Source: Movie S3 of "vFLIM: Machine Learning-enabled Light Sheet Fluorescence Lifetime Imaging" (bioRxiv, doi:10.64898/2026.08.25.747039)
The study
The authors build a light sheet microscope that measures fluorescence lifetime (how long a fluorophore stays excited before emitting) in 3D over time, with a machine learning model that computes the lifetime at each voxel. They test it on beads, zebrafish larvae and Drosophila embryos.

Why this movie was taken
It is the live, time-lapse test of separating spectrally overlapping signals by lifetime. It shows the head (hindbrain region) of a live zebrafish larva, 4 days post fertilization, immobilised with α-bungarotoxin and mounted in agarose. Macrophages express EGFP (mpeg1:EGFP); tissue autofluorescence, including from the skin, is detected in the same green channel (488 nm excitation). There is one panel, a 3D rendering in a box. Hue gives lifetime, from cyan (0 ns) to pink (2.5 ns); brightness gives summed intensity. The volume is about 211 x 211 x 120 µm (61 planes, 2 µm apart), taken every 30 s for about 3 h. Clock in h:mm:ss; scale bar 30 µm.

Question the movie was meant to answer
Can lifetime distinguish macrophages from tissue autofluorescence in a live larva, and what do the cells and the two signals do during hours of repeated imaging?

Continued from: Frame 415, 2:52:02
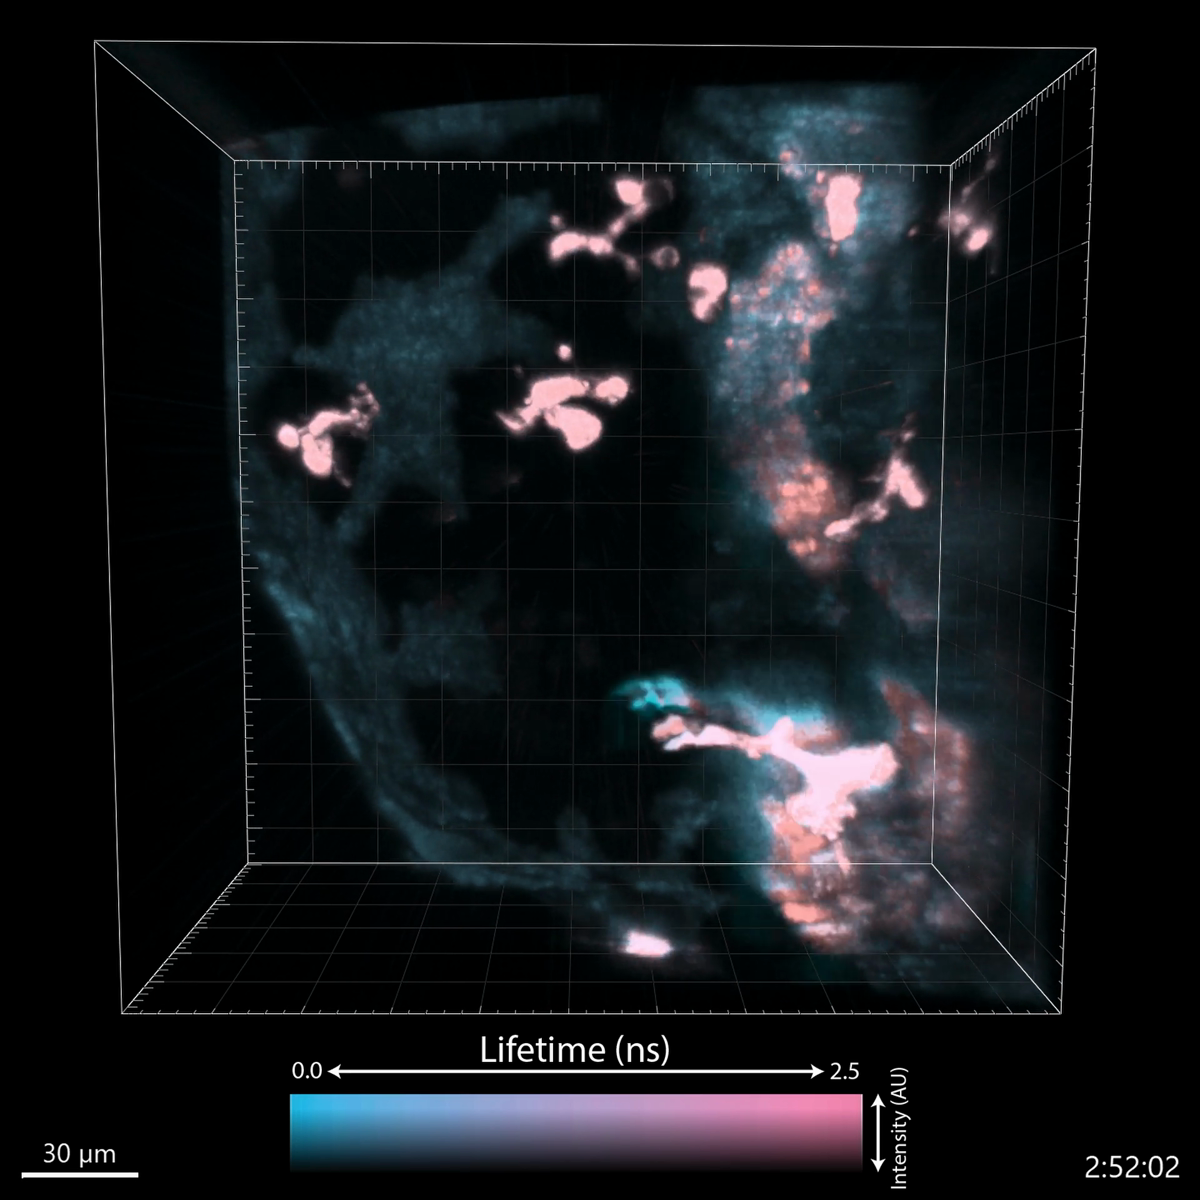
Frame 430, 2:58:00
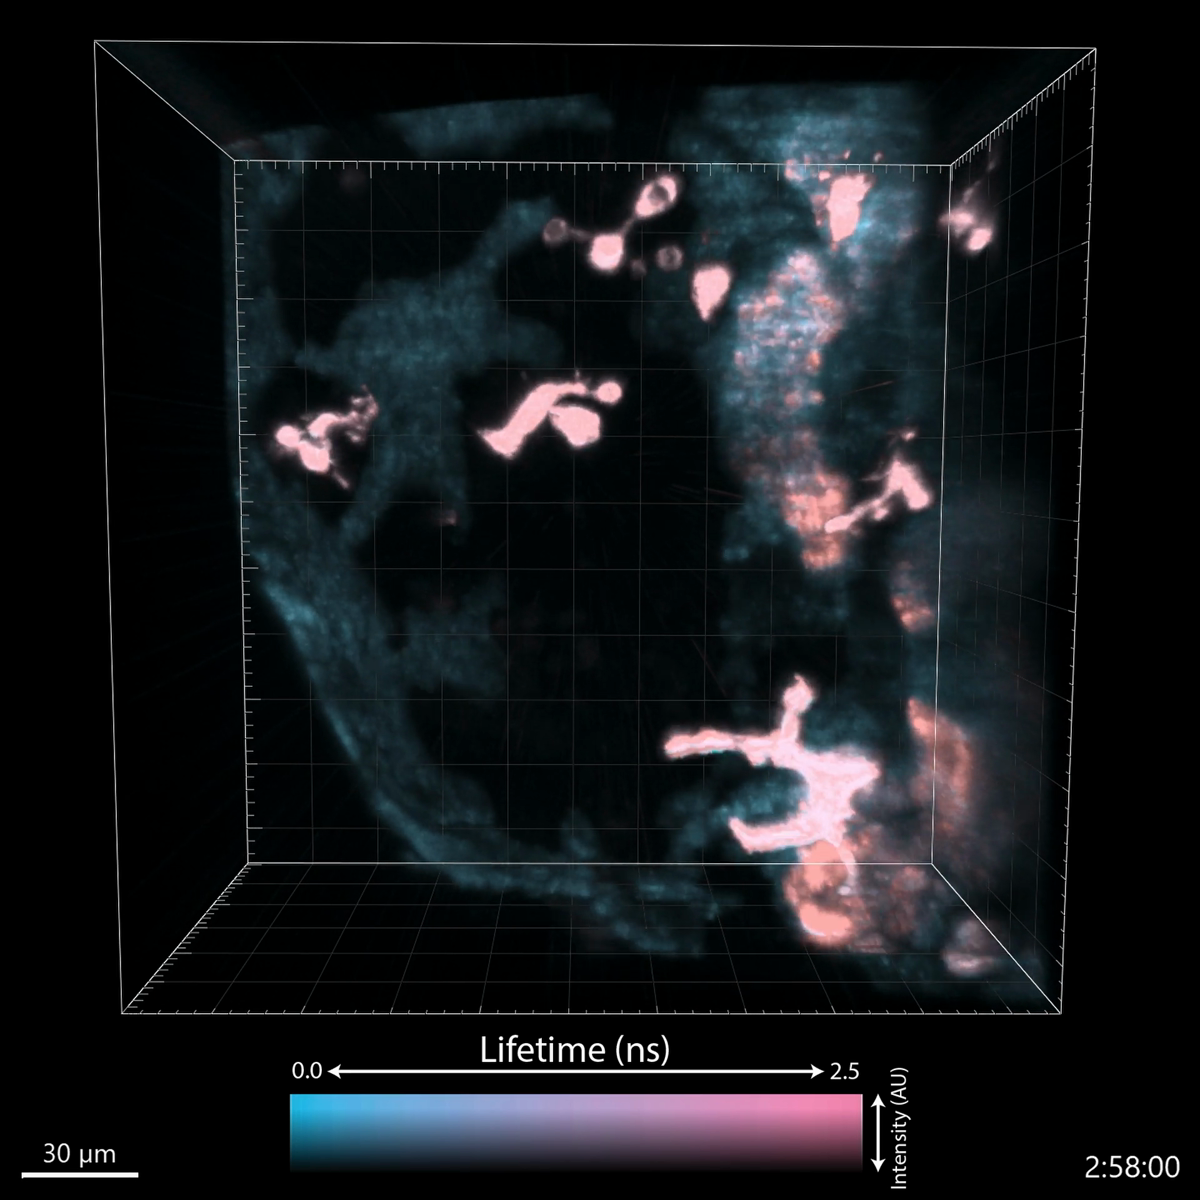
The large macrophage stops advancing its inward arm and opens two new fronts, so "commits" in my last note was premature. The arm tip stalls and slips back a few micrometres, while a bump at its base by 2:56 becomes a knobbed branch about 15 µm long by 2:58, and a lower foot lengthens into a second arm of similar size. Actin polymerization probably restarts at several sites once the first front loses its advantage.

The tethered cell draws its middle into a round body on thin strands. Its upper bulb becomes a ring around a dark centre, and another ring marks the opposite end, while the older thin-walled ring stays put. Repeated hollows favour vacuoles or phagosomes, though no cargo is visible. The central pair thickens a pointed process into a broad arm.

The spindle below the curved sheet fades out, perhaps again only temporarily, while another elongated cell brightens nearer the lower corner from about 2:54. Brief displaced short-lifetime copies of cells fit motion or measurement error. After nearly three hours, macrophages remain active and distinguishable from sheets that have dimmed to about 40% of their starting brightness.

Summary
Macrophages in the larval head survey tissue by extending thin processes, then retracting them or filling them with cytoplasm. Actin-driven protrusion and rear actomyosin contraction probably power this, though neither was labelled; in dendritic cells, losing protrusions are withdrawn by local microtubule loss and actomyosin contraction [PMC7265309]. For the first hour most cells re-aimed arms near their starting positions, with brief crawls (0:15), cytoplasm streaming into a scouting process (0:31-0:45), and a second cell streaming onto the isolated short-lifetime patch (0:36-0:40). By 1:15 one cell had left that patch, moving some 20 µm along a strand to its neighbour, where both later packed into one spiky body. The tethered cell repeatedly refilled old arms (1:26-1:32, 1:52-1:56, 2:41-2:52), and its link to the blocky cell formed and broke twice (1:19-1:22, 2:15-2:24). A cell appeared at the lower corner from 1:35; from about 1:50 a large macrophage, or several, spread in, turned, and extended an arm at about 2.5 µm/min (2:41-2:52), then opened new fronts by 2:58. The short-lifetime sheets kept their area but dimmed to about 40%, and the isolated patch grew arms.

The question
The movie answers partly. Lifetime clearly separates motile, branching macrophages from the sheets at 0:00:30, 0:22:52, 1:15 and 2:58, even where they overlap. The sheets dim steadily without losing area, while mottled long-lifetime material dims little, so bleaching of the short-lifetime fluorophore is likelier than drift in depth. The related live recording, Movie S4, with 61 volumes instead of about 360, kept more than 90% of its sheet brightness, so such dimming is not inevitable, though settings differed. Macrophage brightness is near the display limit and cannot report EGFP bleaching. The separation is not absolute. Mottled, stationary long-lifetime patches remain over the sheets throughout and cannot be assigned to macrophages by lifetime alone. Short-lifetime smears beside cells (2:19:13) probably reflect motion or measurement error. Sustained motility argues against gross phototoxicity, but without an unexposed control, subtle light effects on behaviour remain possible.

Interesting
1. Processes often precede the body and are later refilled (0:31-0:45, 1:05-1:15, 1:26-1:32), and one bulb stayed anchored from about 0:42 until 2:47. Retained arms could store a path or adhesion sites. I am fairly confident of the pattern, not its cause. Membrane and F-actin reporters with sparse labelling would show whether arms truly persist; blocking myosin II would test rear contraction.

2. Rounded hollows recur, and a ring about 6 µm wide formed where two cells had touched (about 2:22) and stayed put to 2:58 while nearby cytoplasm moved. They could be phagosomes, vacuoles or vesicles left behind. My confidence is moderate that they are real compartments, low on identity. LysoTracker, a PI3P reporter or labelled apoptotic debris would distinguish these.

3. The isolated patch changes from rounded and lobed (0:22:52) to angular (1:15) to thin-armed (2:58), while mottled long-lifetime patches stay in place and shift to longer lifetime as the sheets dim. Arms growing in separate directions favour remodelling pigment cells over tilt, and the patches may be a second autofluorescent material or EGFP-positive cells. Confidence is moderate for remodelling, low for identity; non-transgenic siblings and pigment-cell reporters would test both.

